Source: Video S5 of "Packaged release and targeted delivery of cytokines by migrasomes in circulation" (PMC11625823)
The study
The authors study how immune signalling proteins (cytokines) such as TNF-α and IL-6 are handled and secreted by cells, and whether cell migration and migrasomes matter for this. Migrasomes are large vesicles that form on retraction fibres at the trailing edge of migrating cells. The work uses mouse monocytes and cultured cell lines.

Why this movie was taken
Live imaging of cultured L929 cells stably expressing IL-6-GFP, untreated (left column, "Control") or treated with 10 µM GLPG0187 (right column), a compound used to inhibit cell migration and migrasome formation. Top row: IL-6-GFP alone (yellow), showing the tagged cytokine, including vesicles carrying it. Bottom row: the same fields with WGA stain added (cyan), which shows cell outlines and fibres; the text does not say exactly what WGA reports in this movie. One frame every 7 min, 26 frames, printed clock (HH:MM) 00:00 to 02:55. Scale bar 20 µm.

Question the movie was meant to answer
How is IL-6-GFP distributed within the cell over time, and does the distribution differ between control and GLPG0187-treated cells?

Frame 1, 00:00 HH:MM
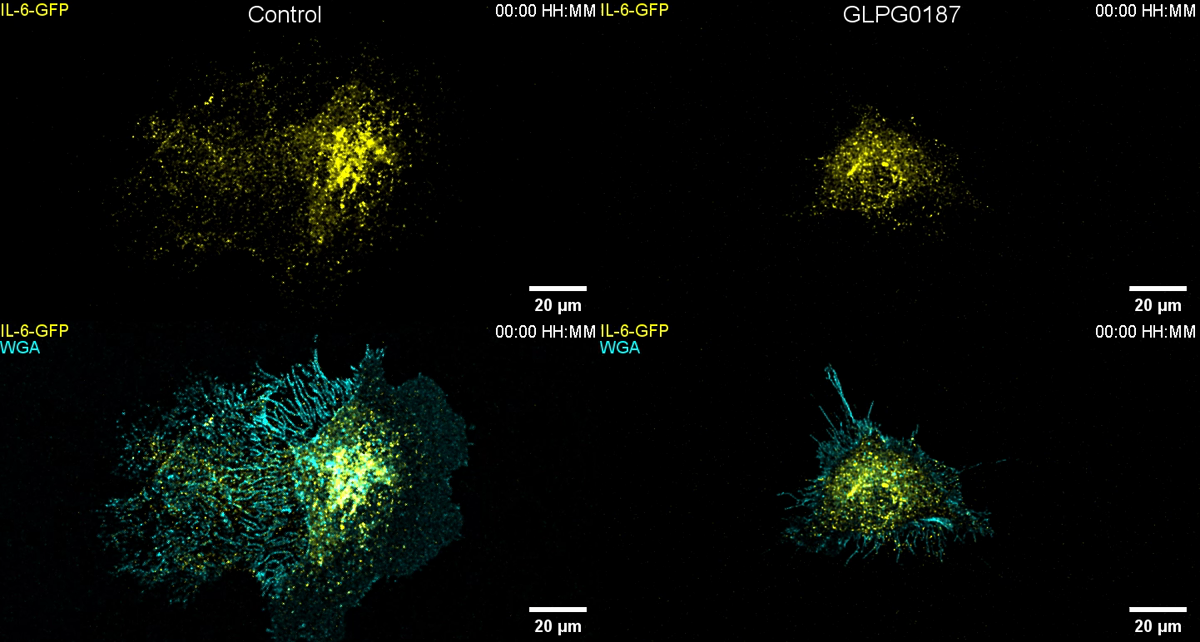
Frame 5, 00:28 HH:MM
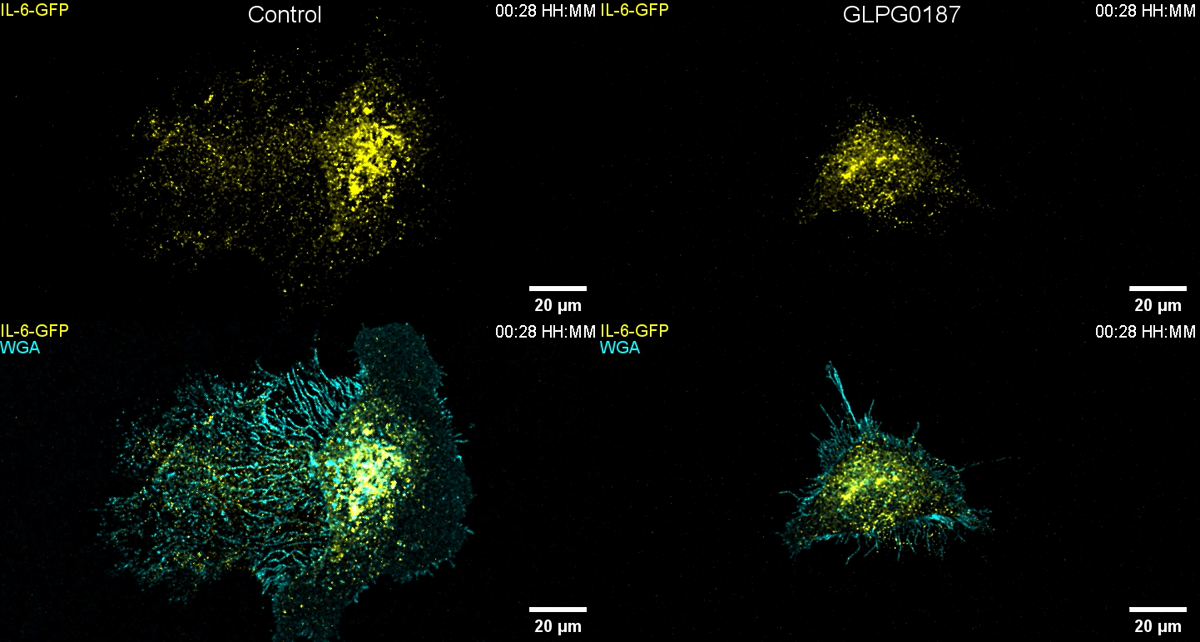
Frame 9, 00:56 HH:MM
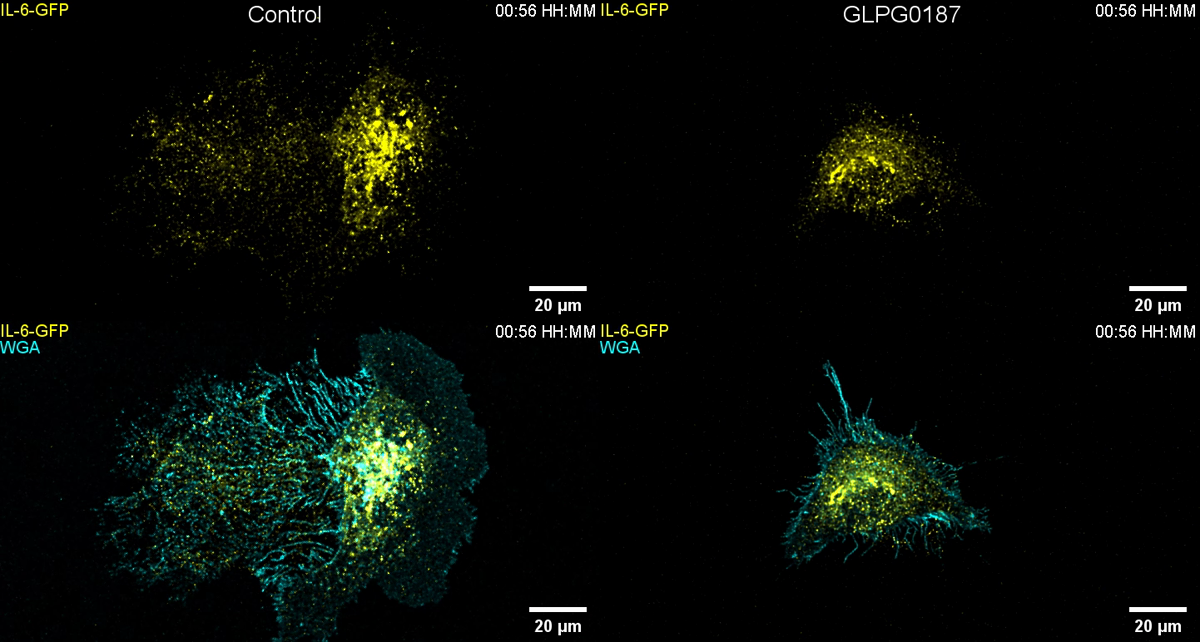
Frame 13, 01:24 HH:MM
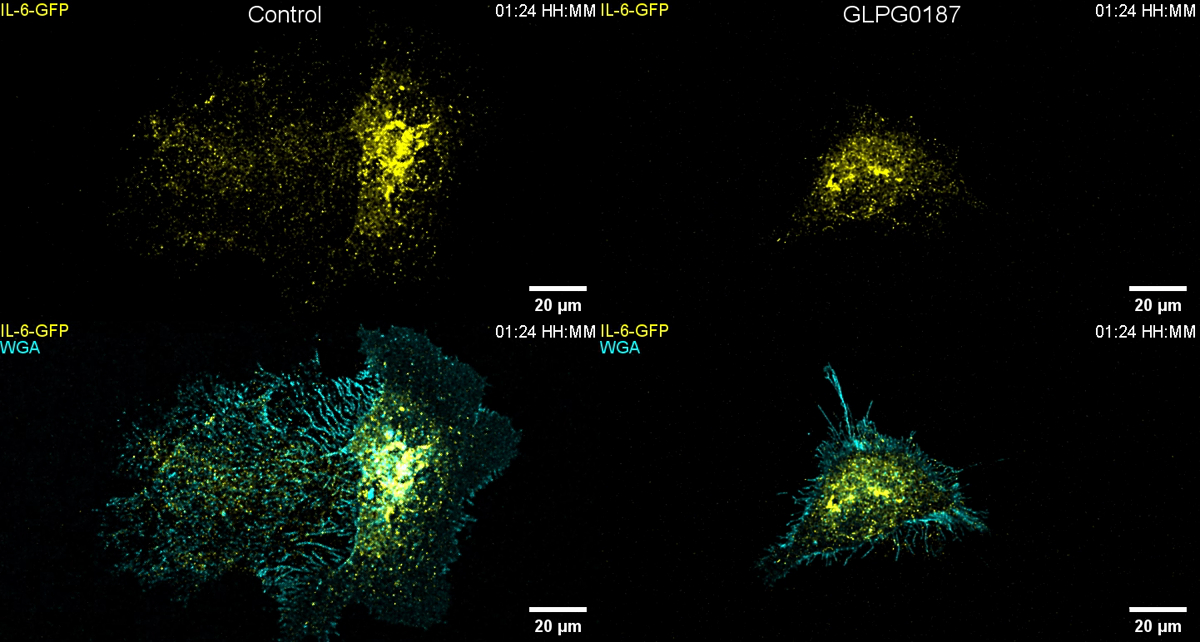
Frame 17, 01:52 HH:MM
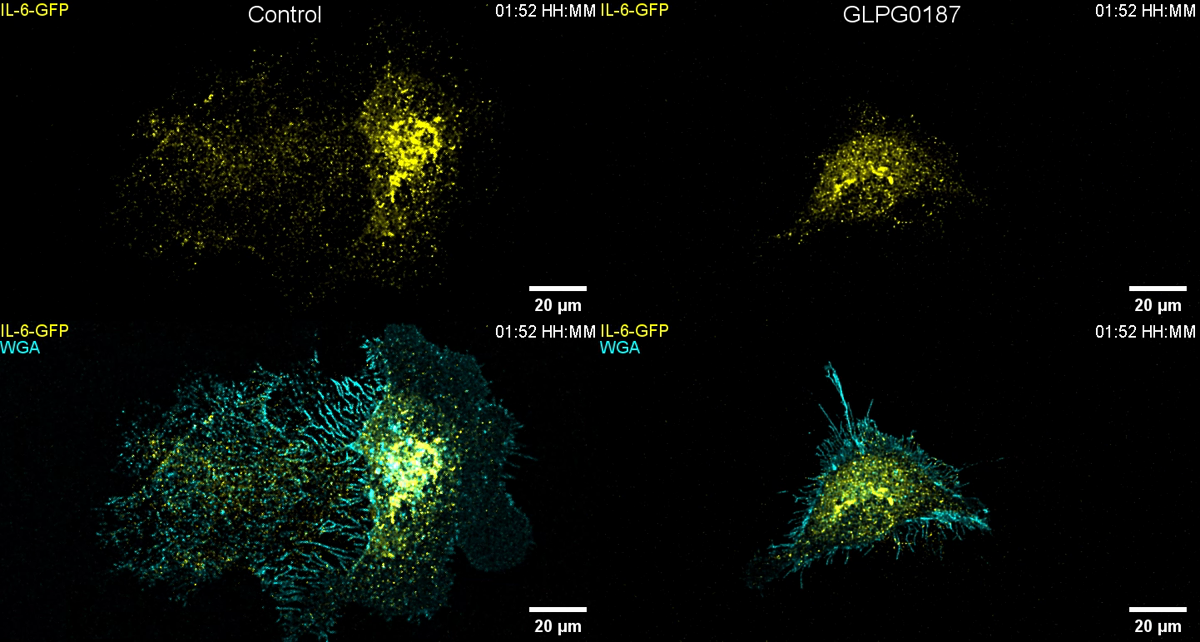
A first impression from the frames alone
Retraction fibres break into beads with age and a gap opens behind the cell while IL-6 puncta nearby persist. Seen: fibres that are long and continuous at the start become short separate pieces, and the space between the old curved line and the rear clears progressively, while trail IL-6 puncta elsewhere keep their positions. My earlier measurement found that piece size fell by more than half by about 00:56, with no comparable steady change in older trail or in the treated cell's edge fibres, which argues against bleaching alone. Inference: fibres may sever under tension or pearl into fragments, turning a tethered trail into isolated packets that can no longer exchange cargo with the cell. Alternative: WGA-labelled membrane drains back into the cell or fades locally.

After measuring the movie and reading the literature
Fibres behind a crawling cell become beads
In both stained control cells we could examine, the thin membrane threads left behind a crawling cell turned from continuous lines into rows of dots and lost much of their stain, which matches the already described break-up of retraction fibres into small vesicles.

What is missing comes first. These data hold one membrane stain at 7-min intervals and 0.36 um pixels. They cannot show that a fibre is severed, that tension does it, or that cargo exchange stops.

The visible change is real. Behind the control cell, long WGA-stained retraction fibres become short dots. In a fixed central field the typical piece fell from 28 px (10 um) to 12 px by 00:56 and 7 px at the end, with elongation 4.0 to 2.0 (trend rho -0.88). Dimming the first frame artificially, with noise, does not reproduce this. Later beads lie on earlier fibre tracks (45 versus a null of -0.9 +/- 4.4), so fibres fragment in place. Stain is also lost: mean WGA halves and beads neither brighten nor multiply. The 'gap' is a thinned, beaded field rather than an empty one. IL-6 puncta there keep position and lose about 12% of mean signal.

The same happens in the control cell of Video S4, more clearly: 4 of 4 fields end as 3-5 px dots, on earlier fibre tracks in 4 of 4 registered tests. That makes 2 of 2 control cells with WGA. Videos S6 and S7 show cytokine only.

Some measurements went the other way. In the upper fan the trend was weak (p 0.15) and elongation did not change, although the break-up is plain by eye. Treated edge fibres stay long in this movie but shorten by about half in S4 without becoming round dots, so treated cells are not a clean negative. Fibre shape does not fall steadily with distance from the rear. In Video S7's control the trail IL-6 peaks vanish after about 3 h 45, so persistence of IL-6 is limited to the window seen here.

The best reading is ordinary breakdown of retraction fibres into beads. Pearled but still connected tubes, and partial drainage into the cell, remain possible.

The source paper says in its Introduction that retraction fibres break down as the cell migrates away. Fig. 2c shows these cells at 0, 63 and 175 min with WGA, without comment on the fibres. Fig. S3 shows distal dots and proximal fibres. Outside the paper, retractosomes are described as vesicles formed within minutes along broken-off retraction fibres as beads on a string (review opened) and by pearling after breakage (review opened). The primary paper could not be opened.

One possible new point, that IL-6 puncta mark surviving fibre stretches, is no larger than colour leak and is not claimed. The finding is real, repeats, and is already known.

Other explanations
(1) Tubes pearl but stay joined by necks too thin to see: about 12%. For: only WGA is seen, and published bead strings can be connected. Against: in S4 dots stay well separated for hours. Not excluded.
(2) Membrane drains into the cell, without breaking, as the sole cause: about 5%. For: WGA falls and beads do not brighten. Against: beads remain on the former tracks in both cells. As a partial contributor it is quite possible and unresolved at 7-min intervals.
(3) Bleaching, focus, display scaling or stain loss alone: about 3%. Against: dimming controls, stable old trail, unfaded treated fibres in this movie. For: treated-fibre pieces shorten in S4, so some image-wide contribution in that movie cannot be excluded.
(4) IL-6 colour leaking into the WGA panel: rejected; leak about 23 grey levels where IL-6 is brightest versus bead peaks about 110.

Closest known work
Nearest that I opened: PMC11473597 (passages), a review that says retractosomes, 50-250 nm, come from breakage of retraction fibres and form within minutes as 'beads-on-a-string'. Same: fibre to row of beads after the cell moves on. Differs: beads here are not size-resolved, and the loss of continuity runs over tens of minutes to hours across a field.
PMC7617726 (opened, passages): after fibre breakage the membrane pearls into small connected spheres; same process, and it already joins the two mechanisms the first reader offered.
PMC9525614 (Wang et al. 2022, the primary retractosome paper): tried, not available; known only through those reviews.
PMC5674152 (search opening only): fibres eventually break and migrasomes detach.
PMC11291916 (opened, passages): secretory carriers and detached migrasomes in L929; cargo, not fibre break-up.
PMC9950420, PMC11900186 (search openings only): tension-driven swelling of fibres.
What is left as new: only a rough time course and the fact that IL-6 puncta hold position through it, in one cell. No new phenomenon.

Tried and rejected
Dimming as the cause. Drift and saturation. Beads brightening as fibres collapse into them: not seen. IL-6 puncta predicting fibre survival: not separable from colour leak. A clean dependence on distance behind the rear: not monotonic, and confounded with age. Treated cells as a clean negative control: holds here, fails moderately in S4. First S4 bead-on-fibre test, unregistered, was inconclusive; repeated with independent registration and clear. IL-6 persistence as a general rule: not supported over 5 h in S7.

